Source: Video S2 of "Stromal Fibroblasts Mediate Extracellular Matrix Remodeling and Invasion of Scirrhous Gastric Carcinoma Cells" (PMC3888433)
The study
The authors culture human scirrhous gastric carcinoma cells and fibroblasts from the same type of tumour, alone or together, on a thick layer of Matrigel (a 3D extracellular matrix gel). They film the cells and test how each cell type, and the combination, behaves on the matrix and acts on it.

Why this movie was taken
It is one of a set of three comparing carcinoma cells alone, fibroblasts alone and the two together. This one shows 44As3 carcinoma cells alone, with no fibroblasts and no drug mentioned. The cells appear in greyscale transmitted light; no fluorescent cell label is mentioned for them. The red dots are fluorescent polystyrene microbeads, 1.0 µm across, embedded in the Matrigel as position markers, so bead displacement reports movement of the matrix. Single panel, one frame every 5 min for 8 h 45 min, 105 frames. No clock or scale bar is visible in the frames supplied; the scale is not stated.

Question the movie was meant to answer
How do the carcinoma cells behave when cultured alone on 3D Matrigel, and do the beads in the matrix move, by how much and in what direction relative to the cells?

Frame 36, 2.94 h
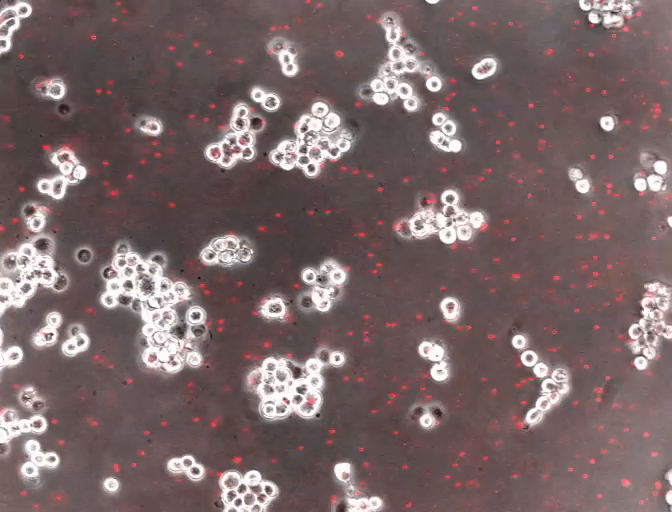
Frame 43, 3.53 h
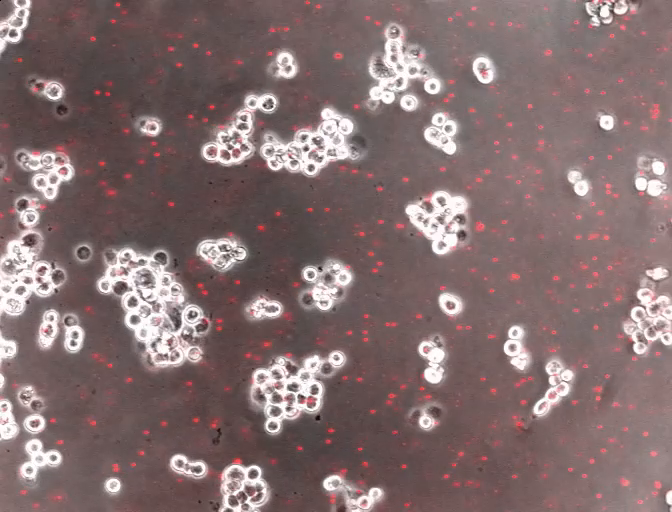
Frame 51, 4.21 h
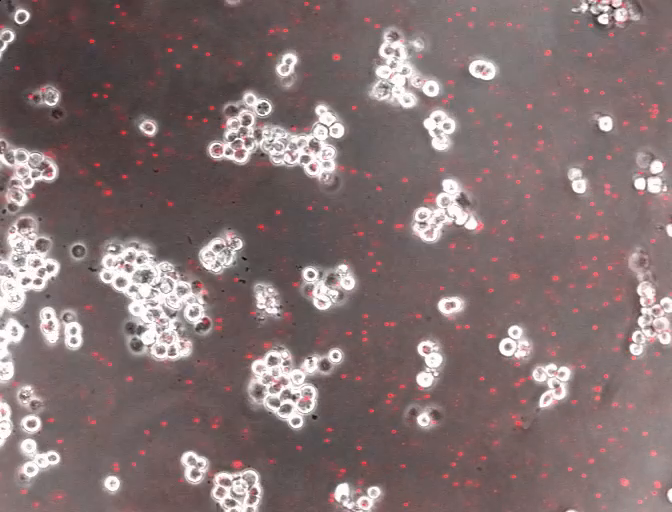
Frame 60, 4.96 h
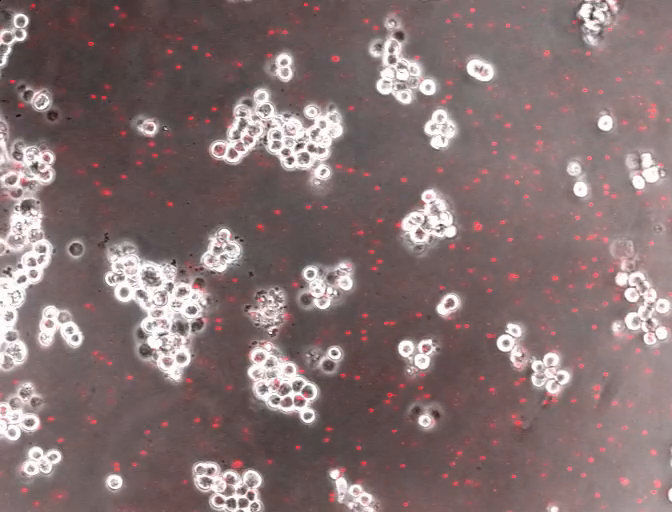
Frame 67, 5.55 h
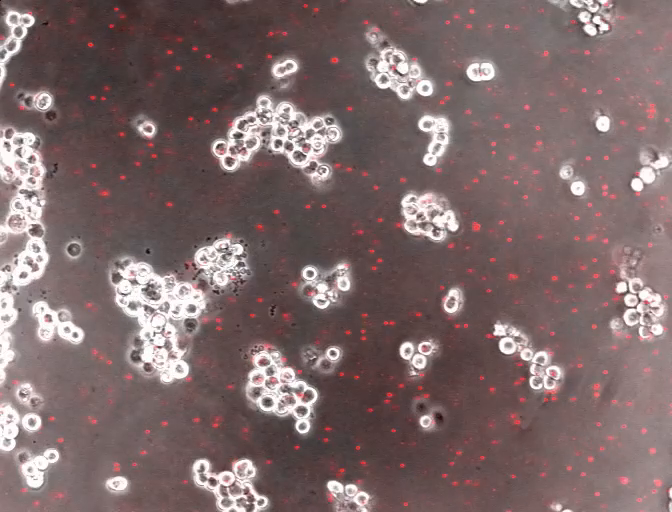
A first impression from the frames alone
Gel near the left-edge cells shifts toward them mainly in one episode, stretching the matrix behind it. The notes describe the creep as gradual and not tied to single events. In the close-up sheets, beads nearest the left-edge cells, including the brightest bead of this region, shift toward that edge by roughly half a cell diameter. Most of this falls between about 3 and 6 h, after which they nearly stop. Beads about three cell diameters farther from the edge hardly move sideways, so their spacing widens and the gel seems locally stretched. In the same window the upper-left clump and neighbouring groups move into the left-edge column. This is inference, but localised traction by a consolidating, partly out-of-view cell mass fits better than uniform gel relaxation, and this part of the movement is not convergence on the left-central mass. By-eye positions on downsampled sheets make the size provisional.

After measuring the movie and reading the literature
One merging cancer-cell clump locally stretches the gel
In one film, gel beside a clump of stomach-cancer cells was pulled up to 0.6 of a cell width towards a neighbouring mass as the clump joined it, stretching a small patch by about 15% in three hours, and the stretch remained; whether that clump did the pulling was not tested.

What cannot be settled comes first. This is one event in one film of carcinoma cells alone, with no inhibitor, cell lysis or cell-free gel, so the source of the pull and its machinery are untested.

What is seen is solid. Scirrhous gastric carcinoma cells, said by their authors to move beads 'only slightly', do deform the gel locally, and beads converge on several clumps. On average the authors are right: median bead path is about half that of the fibroblast film, as in Fig. 2C. Beside the left-edge cells, three near beads moved 6-9 px, 0.4-0.6 of a cell, toward the edge in frames 36-67, relative to beads three cell diameters farther off. Bead spacing is immune to drift: a 12-bead patch stretched 6.6% in the first 2.3 h, 15.0% in the next 3 h while narrowing 5.3% across, and 1.8% in the last 3 h. It is the most stretched of 95 overlapping patches in that window, and it did not recoil by the end.

The reader's word 'episode' is a little strong. Creep came first, the best 3-h window begins at frame 26, and any window starting at frames 11-35 gives 13-15%. It is better called an acceleration followed by a stop.

The upper-left clump joined the left-edge cells in the same hours. Its retreat and the gap widening correlate at -0.87 over frames 5-75, but only about -0.6 over frames 5-100. I then searched the film for other mergers. Of 4 found, 3 had local inward bead speed in its top quarter around the merger; 1 was near the bottom. That is suggestive, at about the 5% chance level. The clump edge also retreated near 7 h with almost no bead response. Merging is therefore neither necessary nor sufficient. I hold local cell traction at 85%, but the visible clump as main source at only 60%, since cells outside the frame could pull both.

The source paper partly covers this: Fig. 2B plots the trajectories in a crop that omits most of the left-edge column, and Fig. S1 has no beads. In kind it is known: MDCK cells pull Matrigel beads toward their masses through Rho-kinase, tumour aggregates merge by contractile cables, and spheroid pull can start locally and late. What remains is time-resolved strain beside one merging carcinoma clump. Repeated mergers in a wider field, with and without blebbistatin, followed by lysis, would decide it.

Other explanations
1. Contractile mass outside the frame pulls clump and gel together: about 20%. For: clump ends at the frame edge, partner partly unseen. Against: pull decays around the visible clump, which does not exclude it.
2. Counter-pull by the upper-centre and left-central masses: about 10% as main cause. For: far beads creep steadily the other way, and the early stretch precedes clump motion. Against: near beads make most of the change in frames 36-67.
3. Gel-wide relaxation or swelling: about 3%. Against: bulk spacing rates elsewhere fall steadily (0.0121, 0.0109, 0.0081 per h); other patches peak at other times. No cell-free gel exists to finish this test.
4. Drift, focus or tracking error: about 1%. Against: drift-free spacing, 0.2 px noise, no duplicate frames; bead 169's brightening is noted, but other near beads agree.
5. Aggregate surface tension instead of migration-type traction: not separable here; it sits inside the 85%.
The remainder of the 100% is unassigned.

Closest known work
NEAREST: PMC4571640 (opened). MDCK epithelial cells pull beads in Matrigel toward their masses; about 10 times slower with Y-27632. Same: epithelial cells without fibroblasts deform Matrigel. Left as new: bead strain over time beside one merging carcinoma clump, accelerating then stopping.
PMC13768457 (opened): MDA-MB-231 spheroids pull matrix inward with regionally delayed onset tied to protrusions. Same: local, event-timed pull. Differs: single spheroids, tens of hours, collagen-containing matrix.
PMC4366230 (opened): tumour aggregates in Matrigel merge by contracting cell cables. Same: contractile merging. Differs: no bead data found.
PMC11069407 (opened): glioblastoma spheroids contract collagen partly by surface tension. Differs: collagen, no mergers.
PMC4607978 (opened): clusters aggregate by chemotaxis; matrix deformation not considered.
PMC10483614 (opened): cluster aggregation needing actin, with a myosin role; no bead data in passages read.
PMC6834294 (opened): A431 carcinoma contractility reshapes Matrigel; no bead strain in passages read.
PMC3888433 (source, opened): see above.

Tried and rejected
Rigid drift: rejected by spacing. Gel-wide episode: rejected; other stretched patches peak at frames 15, 25, 28, 34, 55 and 62, this one at 44. Sole or sharply bounded episode at frame 36: rejected; best window starts at 26. Every merger pulls gel: rejected, 1 of 4 does not. Every clump movement pulls gel: rejected, near 7 h. Coculture timing: abandoned, tracks lost. Only site with strong stretch: rejected; pairs elsewhere stretch over 15% across the film.

